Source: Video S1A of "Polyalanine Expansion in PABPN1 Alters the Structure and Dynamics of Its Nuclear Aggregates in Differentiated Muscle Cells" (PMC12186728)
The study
The authors made immortalised human muscle cells (line 2417) that produce YFP-tagged PABPN1 when doxycycline is added. One line carries the wild-type protein (Ala10, 10 alanines), the other the expanded form (Ala16) linked to oculopharyngeal muscular dystrophy. They compare the nuclear puncta the two forms make, using several kinds of microscopy.

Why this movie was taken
It is one of a pair of live recordings, Ala10 (S1A) and Ala16 (S1B). The file is labelled S1A, so it should be Ala10, but no label in the frames confirms this. Green is PABPN1-YFP; no other marker is visible. Cells were imaged by spinning disk confocal from 16 h after doxycycline; the figure legend says the cultures were proliferating. Methods give maximum projections of Z-stacks, one frame per 2 s for about 4 min 20 s; whether the file's frames follow this exactly is unsure. No clock or scale bar is printed.

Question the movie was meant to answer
How do YFP puncta in the nucleus behave over a few minutes, in position, shape and contact with each other, if they change at all?

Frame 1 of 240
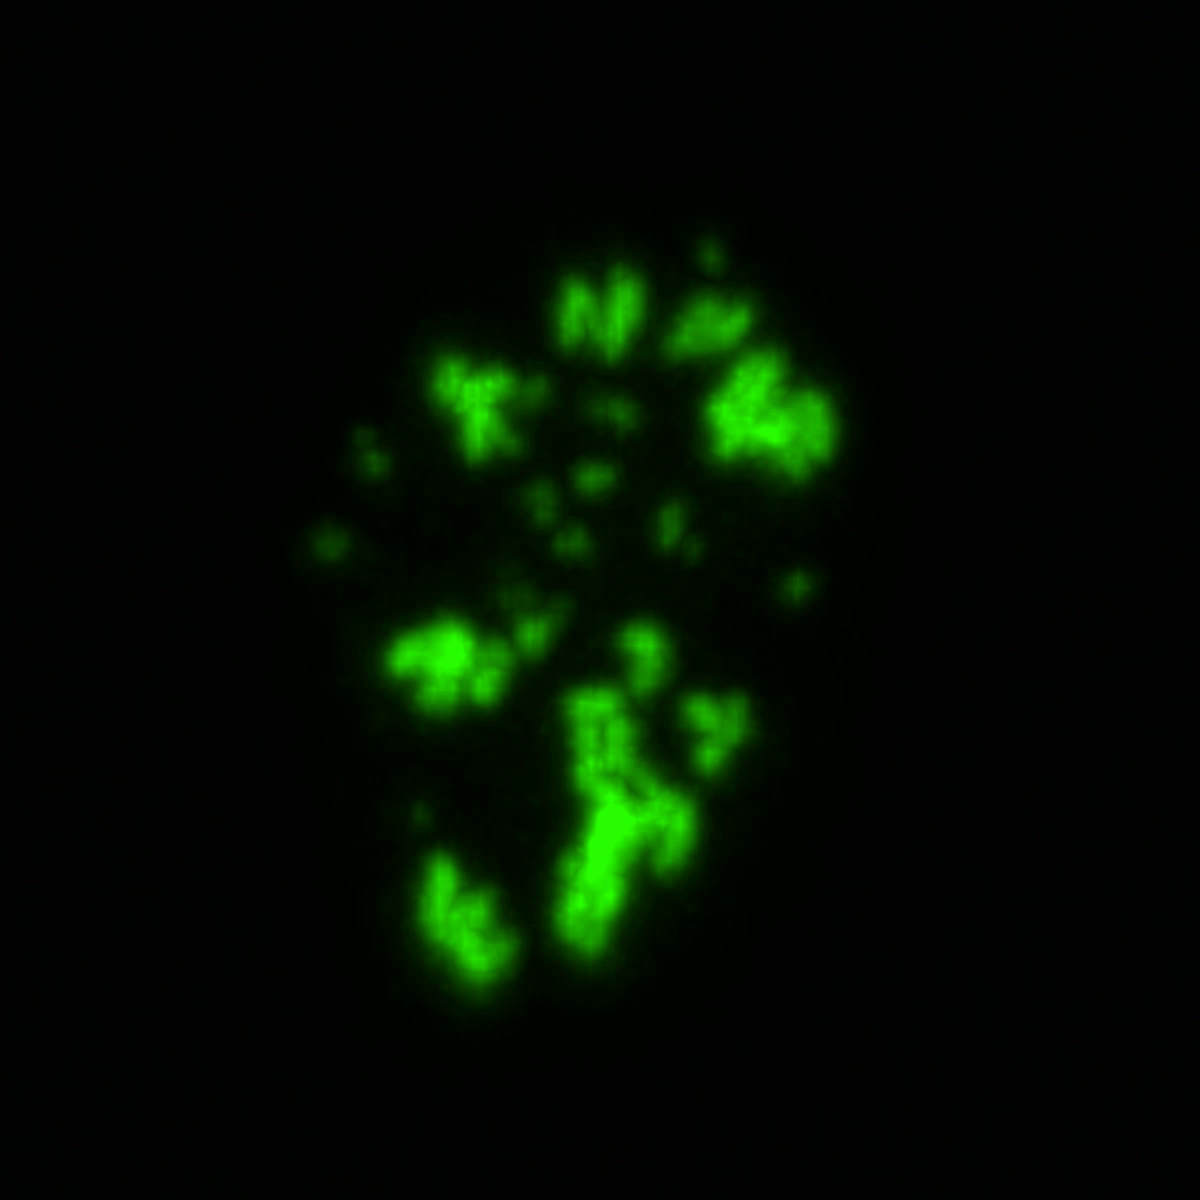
PABPN1 is a nuclear RNA-binding protein that coats the poly(A) tails of new transcripts, helping poly(A) polymerase extend them and influencing where transcripts are cleaved. In other cells it concentrates in nuclear speckles, bodies rich in splicing factors and polyadenylated RNA. Its N-terminal alanine tract expands in oculopharyngeal muscular dystrophy, and the expanded protein forms insoluble intranuclear inclusions. Overexpressed wild-type protein forms puncta too: in other cells these match speckles at 18 h and later fuse into larger, irregular bodies (PMC10403730). The live recording therefore probes their material state: liquid bodies should round up, fuse or exchange lobes, whereas gels, solid aggregates or tethered bodies should hold their shape.

At least 16 h after induction, this cell, presumably Ala10, has concentrated PABPN1-YFP into about twenty bodies spread over what is probably one oval nucleus. Several small, faint puncta coexist with large, lobed clusters, and one branched body looks built from joined subunits, although the projection could stack separate bodies. A weak haze between them, well above the level outside the nucleus, probably combines a dilute PABPN1 pool with out-of-focus light. These irregular outlines do not suggest freely relaxing droplets; they would fit speckle-like bodies shaped by RNA and chromatin, or aggregates. One frame cannot separate these.

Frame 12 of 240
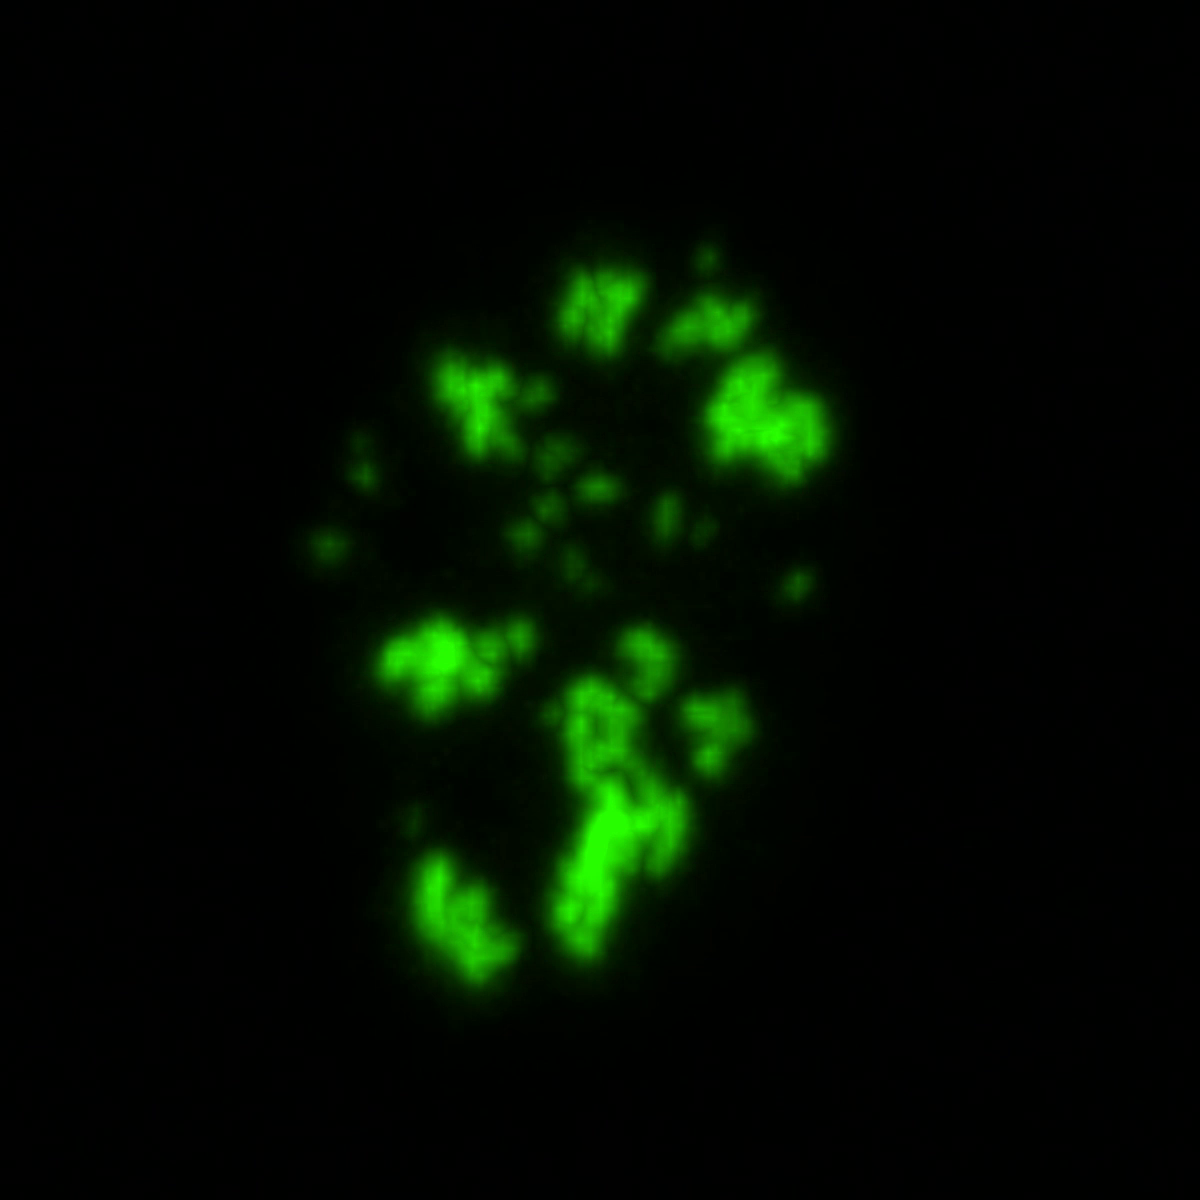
The PABPN1 bodies show two kinds of mobility within seconds. Small, faint puncta in the nuclear interior jump back and forth by about their own width, pairing up and separating with no shared direction, so individual identities are hard to follow. This looks like confined diffusion through gaps in the chromatin rather than transport. The large clusters barely leave their places, probably because their size and surrounding chromatin, or a tether, hold them.

Those anchored clusters are not rigid, however. The two elongated lobes at one pole close most of the gap between them yet keep a thin seam, and a small body settles against the lobed cluster beside it, also still distinct. The short body above the branched cluster bends into a tighter curve. Contact without rounding or clear coalescence suggests flexibly joined subunits or a viscous gel, and weakens the idea of a stiff solid aggregate, although overlap in depth could mimic contact in a projection.

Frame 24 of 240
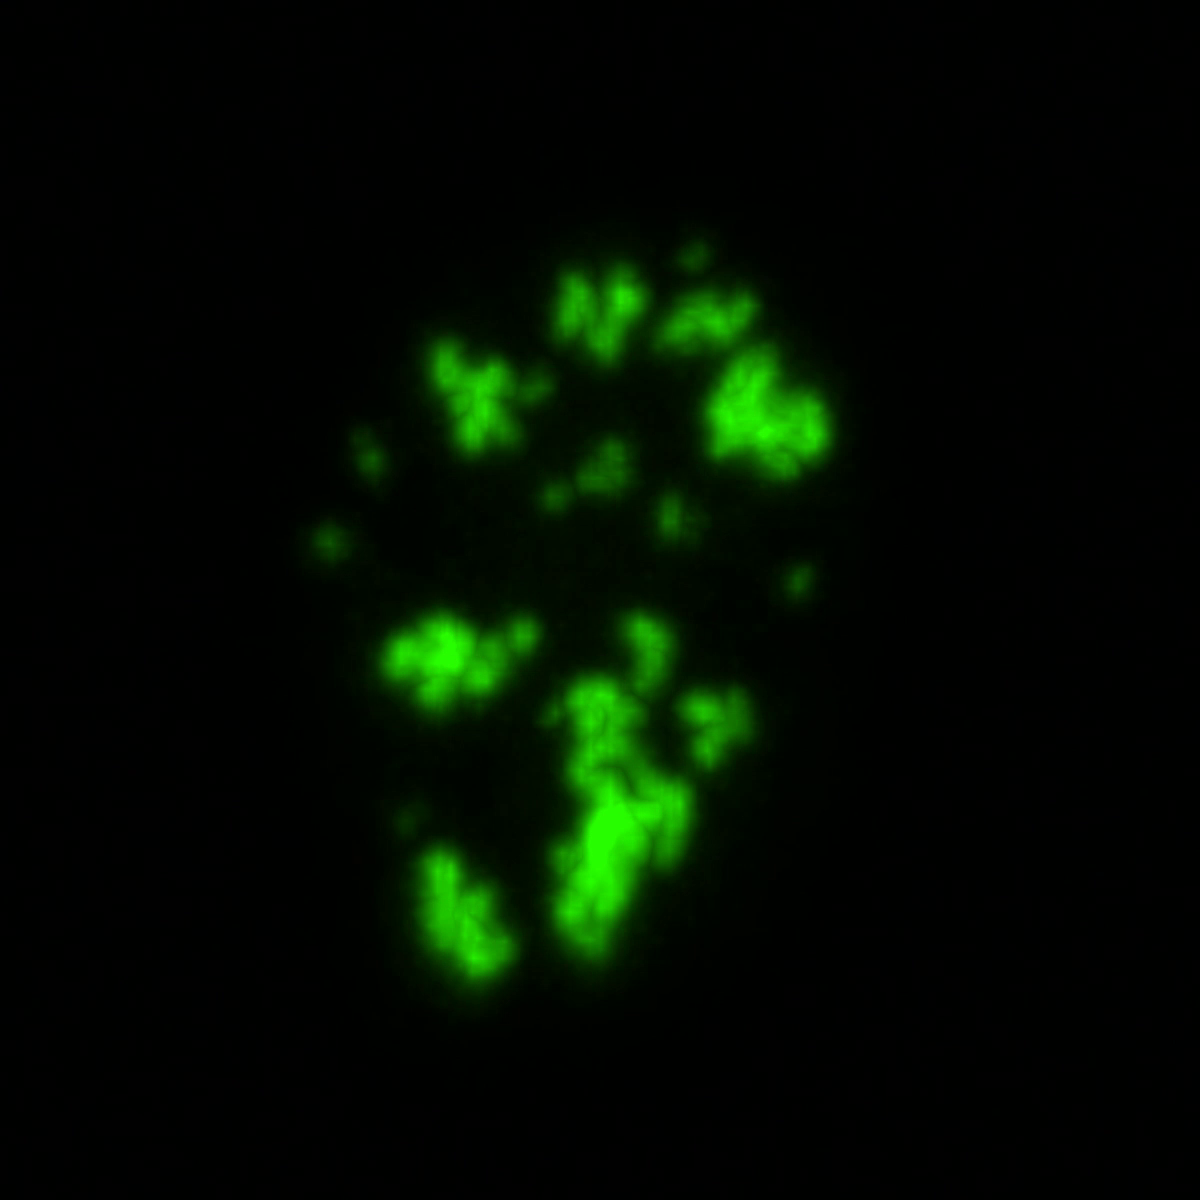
The PABPN1 bodies keep making and loosening contacts without relaxing into rounder shapes. In the cluster nearest one nuclear pole, the seam between two lobes opens into a deep cleft while their bases stay joined. The curved body above the branched cluster straightens, so its earlier bending was reversible. Meanwhile the pore in the branched cluster's upper part fills in, yet its overall layout persists, and a small faint punctum sits against its flank with a seam between them. This probably reflects subunits shifting around lasting junctions, pushed by thermal motion and surrounding chromatin, although tilting in depth could contribute in a projection.

The small interior puncta, scattered at first, end largely as one lumpy group with a single neighbour. Their wandering before this gathering fits chance encounters followed by weak adhesion, perhaps through shared RNA or PABPN1 contacts. The faintest ones can no longer be followed: they may have joined a body, dispersed or left the imaged depth. Lobes within the new group remain visible, so this is clustering, with fusion not shown.

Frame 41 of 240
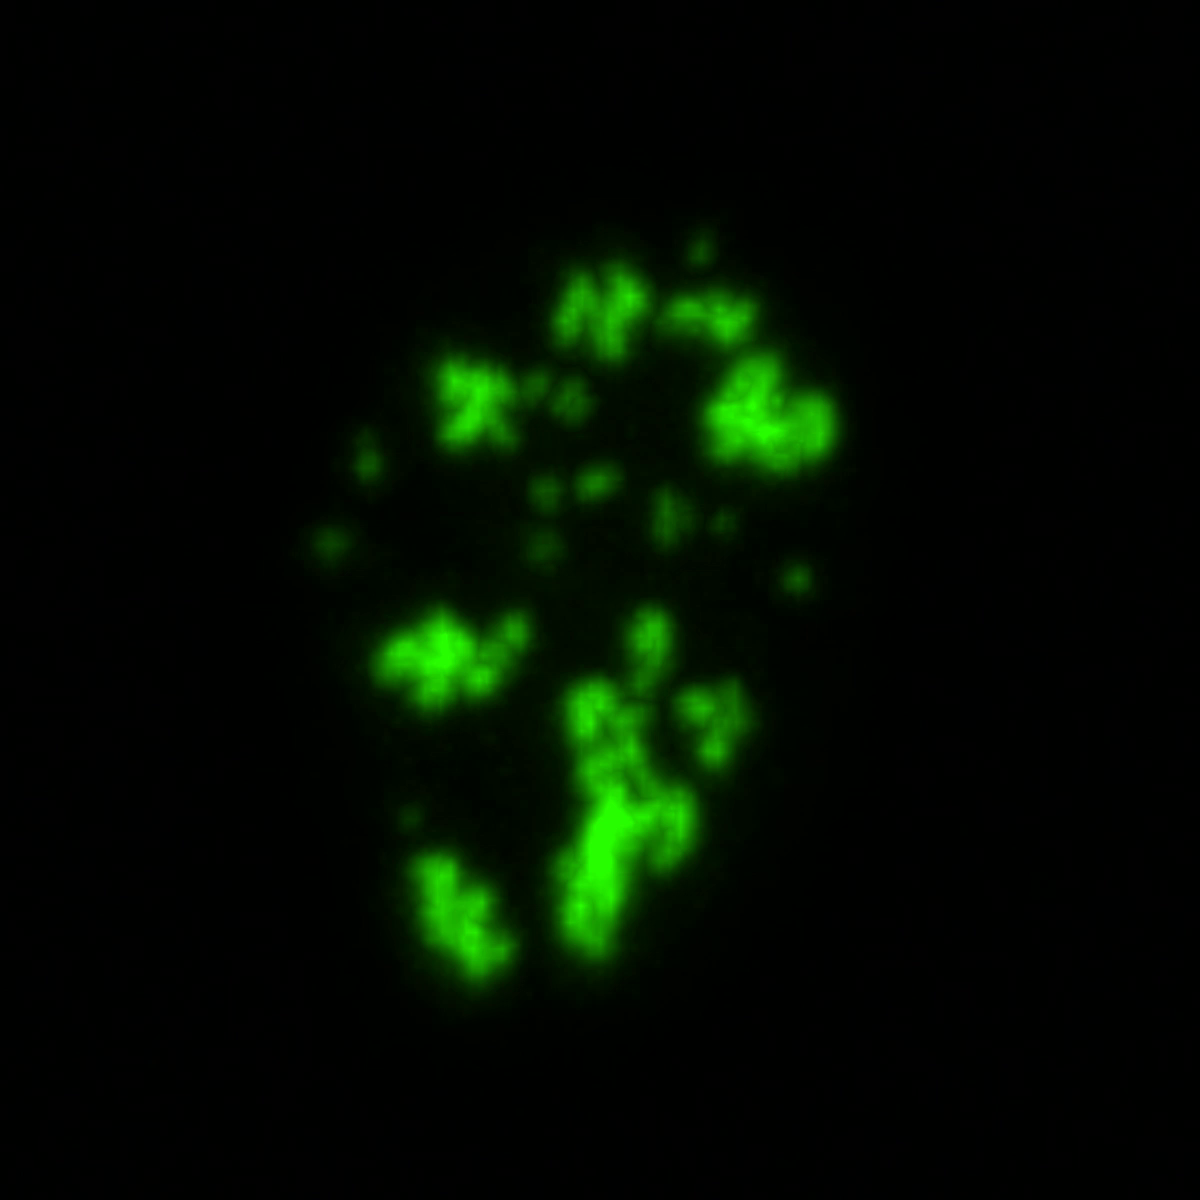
The gathered interior puncta were not durably stuck: within a few frames the lumpy group breaks into separate bodies that disperse, briefly regroup and scatter again, some ending near the X-shaped cluster. This corrects my earlier suggestion of weak adhesion: chance crowding, or overlap in the projection, suffices. More faint puncta are distinguishable now than before, so some earlier losses were probably crowding or depth changes, not dissolution.

Size alone does not set mobility. Equally small, faint puncta near the nuclear edge hold their places while the interior ones roam, which suggests local confinement, probably by denser peripheral chromatin or a tether, with the interior puncta in more open interchromatin space.

The large clusters remain anchored but keep remodelling. The X-shaped cluster draws in its long arm, gaps reopen in the branched cluster's upper part, and the straightened body above now reaches its tip through a narrow neck. None rounds up, which again favours flexibly linked subunits.

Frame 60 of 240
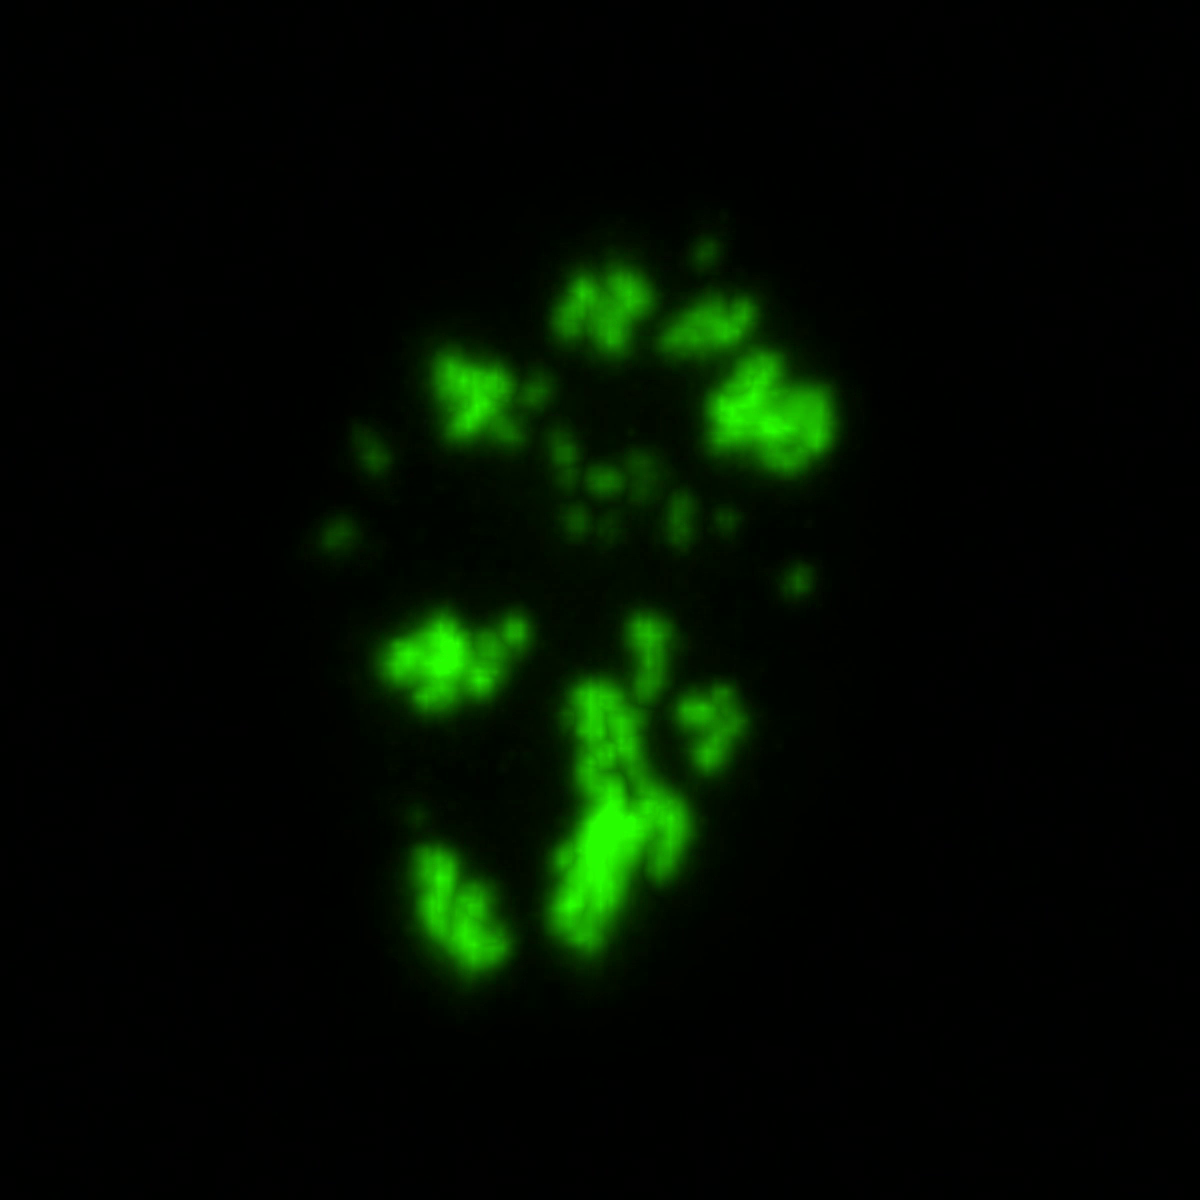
The roaming PABPN1 puncta keep meeting and parting without a lasting merger. Several crowd together in the nuclear interior, separate, regroup differently and end as a loose set of distinct bodies. This further supports chance encounters within a shared space, with little adhesion between puncta. Faint ones occasionally stray toward the clusters in the other half of the nucleus, but no capture by a large cluster is clear.

Mobility also differs within the interior, so my earlier contrast between edge and interior was too simple. A rod-shaped punctum and its faint neighbour stay near their places, and another punctum stays beside the X-shaped cluster without blending into it. Local tethers or small chromatin pockets probably hold these.

The large clusters flex without growing noticeably. A cleft deepens between two lobes of the cluster nearest one pole, while the two-lobed body near the other becomes smoother and more compact but stays elongated. That local compaction is compatible with a slowly relaxing viscous material, although a tilt in depth could produce it too.

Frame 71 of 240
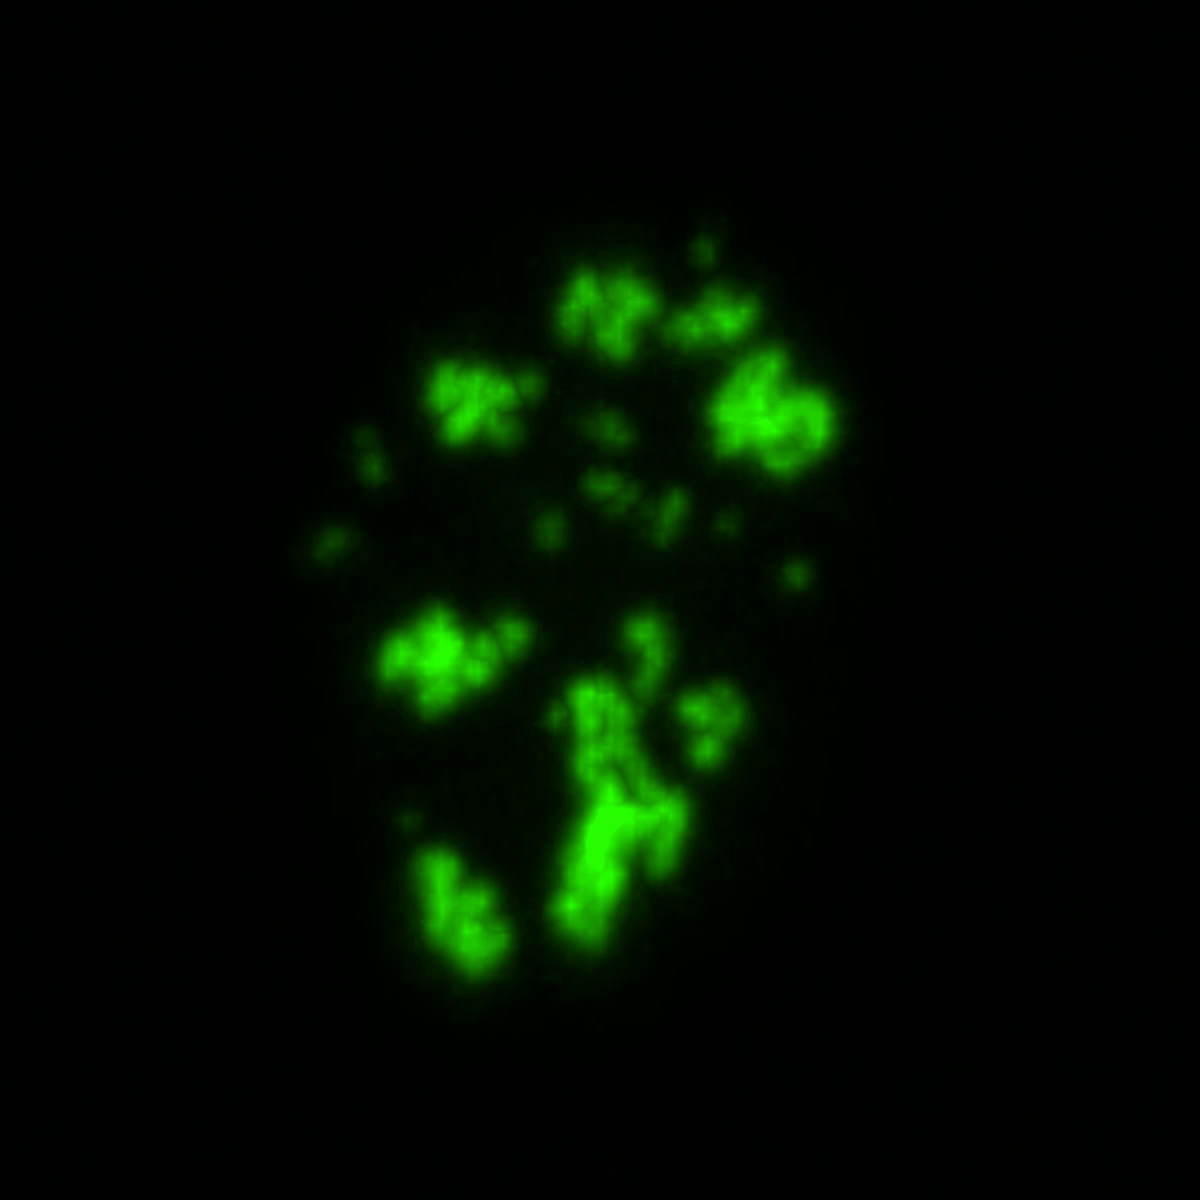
The roaming PABPN1 puncta still diffuse as separate bodies. The X-shaped cluster now gives a clear look at what contact with a large cluster does. One or two roamers join the punctum beside it, linger for several frames, then leave, while the original punctum stays. By the end that punctum presses against the cluster with a thin seam still visible. Proximity therefore does not lead to absorption here. A lasting local tether or chromatin pocket probably holds the resident, while passers-by stick weakly or not at all.

The faint punctum at the flank of the branched cluster's upper part becomes distinct again, in the place where one sat during the first seconds. It was probably the same body, hidden meanwhile against the cluster or at another depth, although a roamer could have taken its place. New assembly cannot be claimed.

The rod-shaped punctum tilts while staying near its place, and one edge punctum resolves into two lobes. The large clusters only flex: a cleft opens between the branched cluster's side arm and trunk below their shared bridge, with no rounding or net growth.

